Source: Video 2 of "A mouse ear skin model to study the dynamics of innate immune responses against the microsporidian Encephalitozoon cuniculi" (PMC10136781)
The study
The authors inject fluorescently labelled spores of the intracellular parasite E. cuniculi into the ear skin of living, anaesthetised mice and use intravital confocal imaging to follow host immune cells and parasites.

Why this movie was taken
It is one of the early recordings of a spore-injected ear; another movie shows a PBS-injected control. The mouse is LysM-EGFP: phagocytes, in particular neutrophils and monocytes/macrophages, express EGFP (green). Ten million spores per ear, split over two sites, were stained with Calcofluor White, a dye that binds chitin in the spore wall; the paper calls this signal blue, but here the second colour is magenta, presumably the spores. Hair follicles and epidermis can autofluoresce. Single panel; average projections of z-stacks. The caption gives 4 h 15 to 4 h 35 after injection, stacks 7 s apart; this file has 7 frames, with the printed clock (apparently h:min) running from 04:15 to 04:21. Scale bar 50 µm. Video 4 has the same stated timing.

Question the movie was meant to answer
Where are the EGFP-positive cells relative to the spores, and how do they behave over this period?

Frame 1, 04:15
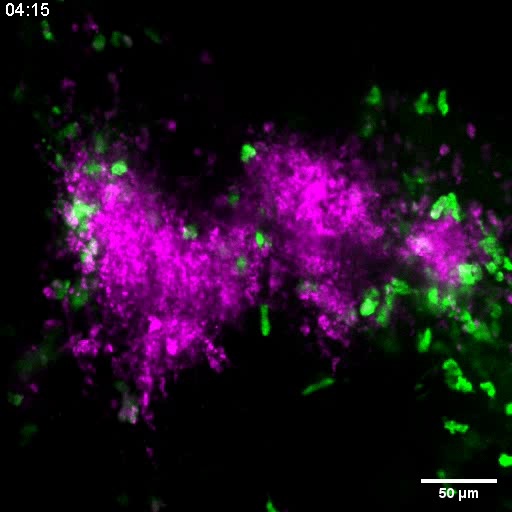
The system is the ear dermis four hours into an innate response to a microsporidian. *E. cuniculi* spores, about 2 µm long and walled in chitin, normally infect by firing a polar tube into a host cell or by being engulfed. Dermal macrophages and damaged tissue typically release chemoattractants that draw neutrophils from venules within hours, with monocytes following. LysM-EGFP marks these phagocytes without separating the types. The recording asks whether they reach, surround or take up the spores, though needle injury alone can also recruit them, hence the PBS control.

Recruitment is already under way but uneven. The Calcofluor-labelled material, presumably spores, forms dense deposits up to more than 100 µm across, with scattered clumps around them. EGFP-positive phagocytes are sparse within the two large deposits and gather at their margins, most densely around the smallest deposit and in the adjoining tissue. Many are compact, roughly 10–15 µm, while others are elongated or lobed, shapes that suggest crawling, which a single frame cannot prove. Where the EGFP and spore signals coincide, at the far edge of the largest deposit and beside the smallest, phagocytes may hold spores, but a z-projection would also merge cells lying above or below them. Some of the larger EGFP bodies are probably several touching cells.

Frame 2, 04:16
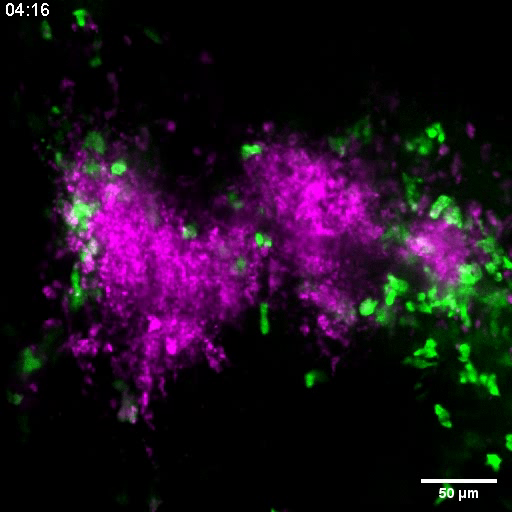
Phagocytes are crawling actively and are already accumulating at the spores, which bears out the motility guessed from their shapes. EGFP-positive area in the field grows by about a fifth in this step, mostly around the smallest deposit, and the first cells reach the middle deposit's upper margin. The spore deposits keep their outlines, so tissue drift cannot account for this. Below the middle deposit, an elongated cell has pulled into a compact body with a faint trailing part. Near the smallest deposit, cells have rearranged into a more continuous cluster along its lower margin. The group above that deposit now lies roughly 20 µm closer, if these are the same cells. That is fast but possible for neutrophils over one minute; the caption's 20 min for the recording would allow steps nearer 3 min and slower cells.

By contrast, several EGFP-positive bodies at the far edge of the largest deposit barely move. They may be phagocytes that have stopped to handle spores, or resident macrophages. The bent body above the smallest deposit proves to be at least two touching cells: one limb stays while the other separates and slides onto the deposit's edge. Directions elsewhere are mixed, so chemotaxis toward spores is not established, and no uptake is resolved.

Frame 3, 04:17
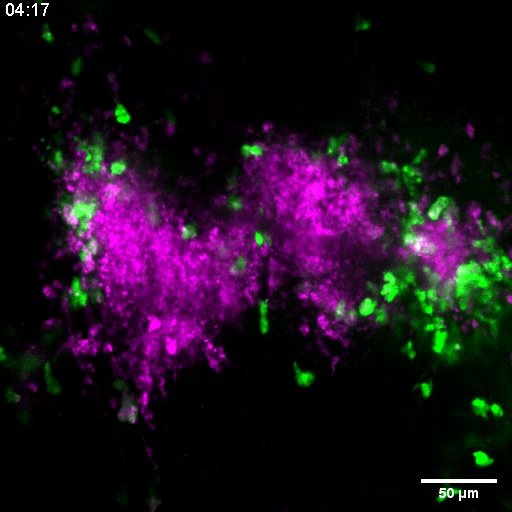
Phagocytes are regrouping and still accumulating around the smallest spore deposit, while the large deposits remain sparsely occupied. Along its lower margin, the chain of EGFP-positive cells has broken up, and a denser patch roughly 25 µm across, too large for one neutrophil, has formed at one end. On the opposite margin, EGFP now overlaps the Calcofluor-labelled material more strongly. These contacts are therefore being remodelled from one frame to the next. More cells have also reached the middle deposit's upper margin. Local clustering could be early swarming, in which neutrophils elsewhere recruit one another through leukotriene B4 (PMC7372224), but crawling cells stacked in the projection could look similar.

Below the middle deposit, the compact cell has shifted about 4 µm and put out a thin process on the side opposite its earlier tail, probably a new protrusion. It has not yet come closer to the spores. By contrast, a rounded cell at that deposit's edge stays put as its neighbours change shape, so motile and arrested phagocytes coexist. The deposits keep their outlines, with no visible clearance.

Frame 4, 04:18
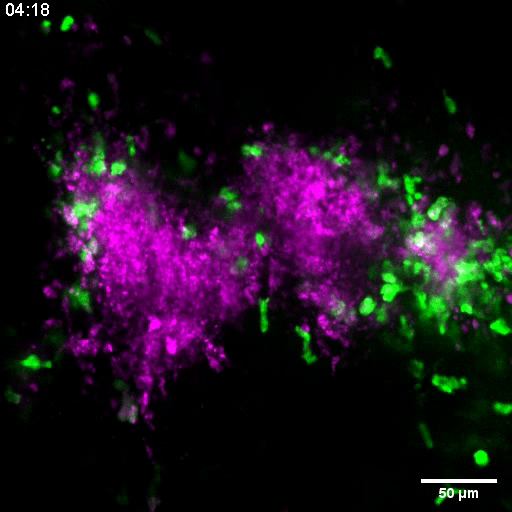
Phagocytes are now moving over or into the smallest spore deposit, not just around it: EGFP-positive area across its core jumps from about a fifth to a half. The projection cannot say whether these cells lie among the spores or above them. The dense patch on the lower margin has become smaller and cells below it have regrouped, but EGFP around the deposit as a whole has risen again. This is therefore net gathering with exchange of places inside the cluster, which fits recruitment or a loose swarm. The strongly overlapping cell on the opposite margin persists, as do the remaining limb of the bent body above the deposit and the rounded cell at the middle deposit's edge. Such stable contact suits phagocytes handling spores, but uptake remains unproven.

Elsewhere a single phagocyte is crawling by extending. The cell below the middle deposit has advanced about 20 µm and stretched to 25–30 µm long, its front at the deposit's scattered fringe. It moved on the side where the thin process had appeared, which supports reading that process as a leading protrusion, though one approach does not establish chemotaxis.

The large deposits' interiors stay sparsely occupied, with no visible clearance.

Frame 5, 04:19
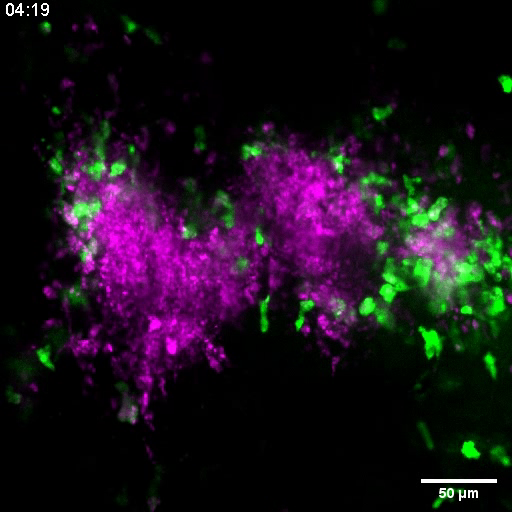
Phagocytes keep closing on the spores, and a contact that looked stable has broken. EGFP now covers most of the smallest deposit's core, where rounded bodies have appeared over the spore signal. The cell below the middle deposit advanced about another 20 µm in the general direction of its earlier protrusion and now lies against the spore fringe. Neutrophils elsewhere crawl by actin-driven protrusion and rear contraction; this would be a fast run if one minute has passed. A lobed cell below the smallest deposit may have travelled almost 30 µm toward it, though a neighbour could have replaced it. Farther out, a round phagocyte that had crawled 7–8 µm in each of the first two steps and then paused has resumed, shifting about 9 µm with a ragged outline. Its stop-and-go movement shows that a rounded shape need not mean arrest.

The strongly overlapping cell at the smallest deposit, which I took as stably engaged, has left that spot, and spore signal remains there. That contact was probably transient probing, or stacking in depth, rather than uptake. The limb of the bent body above that deposit and the rounded cell at the middle deposit's edge stay, so arrest is selective. The deposits show no visible clearance.

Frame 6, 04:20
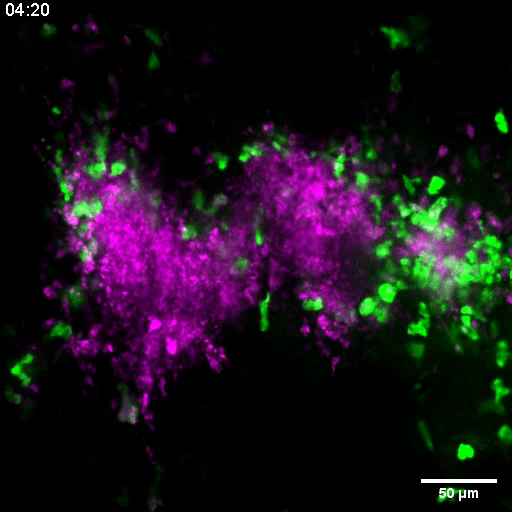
The build-up around the smallest spore deposit levels off in this step while phagocytes spread along the middle deposit's upper margin, where EGFP-positive area grows by about half. On the smallest deposit's outer flank, a partial arc of cells has closed into a ring about 20 µm across around a gap with weak spore signal. They may be enclosing a spore clump, though crawling cells could form this pattern by chance. On its upper margin, two neighbouring bodies now touch.

The cell that had reached the middle deposit's fringe has retracted its elongated rear and become compact, overlapping Calcofluor-labelled material. This suits a neutrophil slowing on contact, perhaps to phagocytose, but uptake is unresolved. At the outer margin of the largest deposit, a cell probably moved about 20 µm and now lies along one side of a compact Calcofluor-labelled clump. Several bright bodies newly visible below the smallest deposit could be fresh arrivals or cells entering the imaged depth.

The outlying round phagocyte is compact again and moved only about 3 µm, slowing after its last run. The rounded cell at the middle deposit's edge stays arrested, and the neighbour that has held its place beside it since 04:18 has now rounded up too.

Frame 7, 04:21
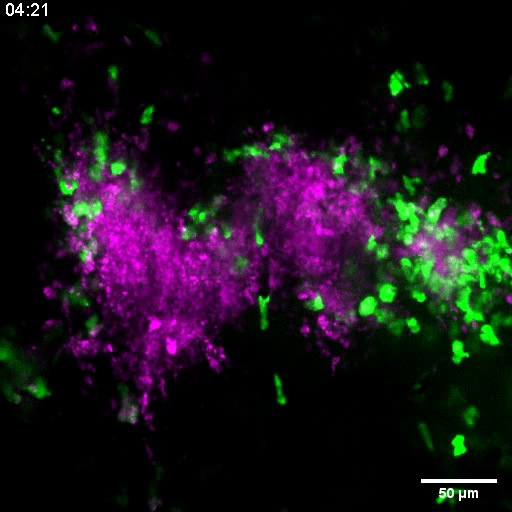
At the outer margin of the largest deposit, one phagocyte has wrapped into a cup around a compact Calcofluor-labelled clump that it only lay beside at 04:20. This is the most uptake-like event so far: a spreading cell enclosing a target would look this way, although a projection cannot show that the clump is inside it. Around the smallest deposit gathering resumes, and the ring on its flank persists while its member cells change shape and arrangement. That weakens chance crossing and favours phagocytes held around a spore clump. The touching bodies on the upper margin have separated, so that contact was brief. The cell at the middle deposit's fringe barely moves, consistent with arrest after contact.

Other phagocytes remain fast and exploratory. Above the smallest deposit, an outlying group now lies about 25–30 µm closer, and a cell above the largest deposit may have moved a similar distance. Near-parallel approach would suit chemotaxis, but this is fast for interstitial neutrophils in one minute, so other cells may have replaced them or the steps may be longer than printed. The outlying round phagocyte has moved again, by about 6 µm. A rod-shaped cell between the large and middle deposits now ends in two short processes, so it is alive and probing.

The large deposits' interiors stay sparsely occupied. Spore signal has faded about as much where no phagocyte lies as where one does, which points to bleaching, not clearance.

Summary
In a spore-injected ear, LysM-EGFP phagocytes were already recruited at 04:15 and kept accumulating: EGFP-positive area in the field rose in every frame, by about 70% by 04:21. Around the smallest deposit it rose from roughly a quarter of the area to a half, pausing only at 04:20, while individual contacts formed and broke. Its core was crossed mainly at 04:18–04:19. Coverage of the middle deposit's upper margin rose about fourfold. The interiors of the large deposits stayed at about 3% coverage. Crawling and arrested cells coexisted. The clearest probable track ran below the middle deposit: compact with a thin process at 04:17, stretched at 04:18, against the spore fringe at 04:19, compact and nearly stationary at 04:20–04:21, after about 50 µm. At 04:20–04:21 one phagocyte at the largest deposit's outer margin wrapped around a spore clump. A ring of cells formed on the smallest deposit's flank.

Speeds depend on the clock. It prints one-minute steps, but the caption's 20 min over seven frames would mean about 3 min each; cells here do change more per frame than in the related movies with clock steps near one minute. The order of events is unaffected.

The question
The movie answers this partly. Location is clear: EGFP-positive cells lie mostly at spore-deposit margins, are densest around and over the smallest deposit, and are rare inside the large ones. Behaviour is mixed: some crawl, some stop and restart (the outlying round cell), some stay (the rounded cell at the middle deposit's edge, 04:15–04:21), and one probably arrests after reaching spores. Net accumulation is visible throughout; directed chemotaxis is not established, since identities are uncertain between frames. The cup-shaped cell suggests engulfment, but average projections cannot separate uptake from overlap in depth. Calcofluor signal fell about 20% with or without overlapping phagocytes, so most of that loss is probably bleaching. In the PBS control, phagocytes also gather and crawl, with only about 12% growth in EGFP-positive area over 20 min; different ears and timing prevent a firm comparison. Work on another parasite in mouse ear found needle injury contributing at 1 h and infection dependence later (PMC3280984). Neutrophils and monocytes/macrophages are not distinguished.

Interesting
1. Phagocytes favour the smallest deposit and spread over its core from 04:18, while the large interiors stay nearly empty. They may penetrate small deposits more easily, or a supplying venule may lie nearby; cells above the spores could look the same. Spore signal in this core fell about 30%, more than elsewhere, through shading by overlying cells, displacement or removal. The pattern is clear, its cause uncertain. Labelling vessels, varying spore dose and analysing single optical planes would test this.

2. Beside the rounded, arrested phagocyte at the middle deposit's edge, a second cell held its place from 04:18 and had rounded up by 04:20. Spore loading or local signals might stop neighbours together; in mouse skin, neutrophils slow sharply on taking up another parasite, *Leishmania* (PMC8302578). But the outlying cell was rounded and still moved, so shape alone does not prove arrest. Confidence is low to moderate. Ly6G and macrophage markers, with high-resolution 3D imaging of spores inside cells, would help.

3. Two rod-shaped EGFP bodies behave differently. The one between the large and middle deposits crept about 6 µm and grew a process that became a fork by 04:21, so it is a living cell, perhaps confined along collagen or in a capillary, rather than a hair. The fainter one, farther out below the smallest deposit, did not move from 04:18 and could be a lodged cell or autofluorescence. Fluorescent dextran, second-harmonic imaging and an EGFP-negative mouse would distinguish these.

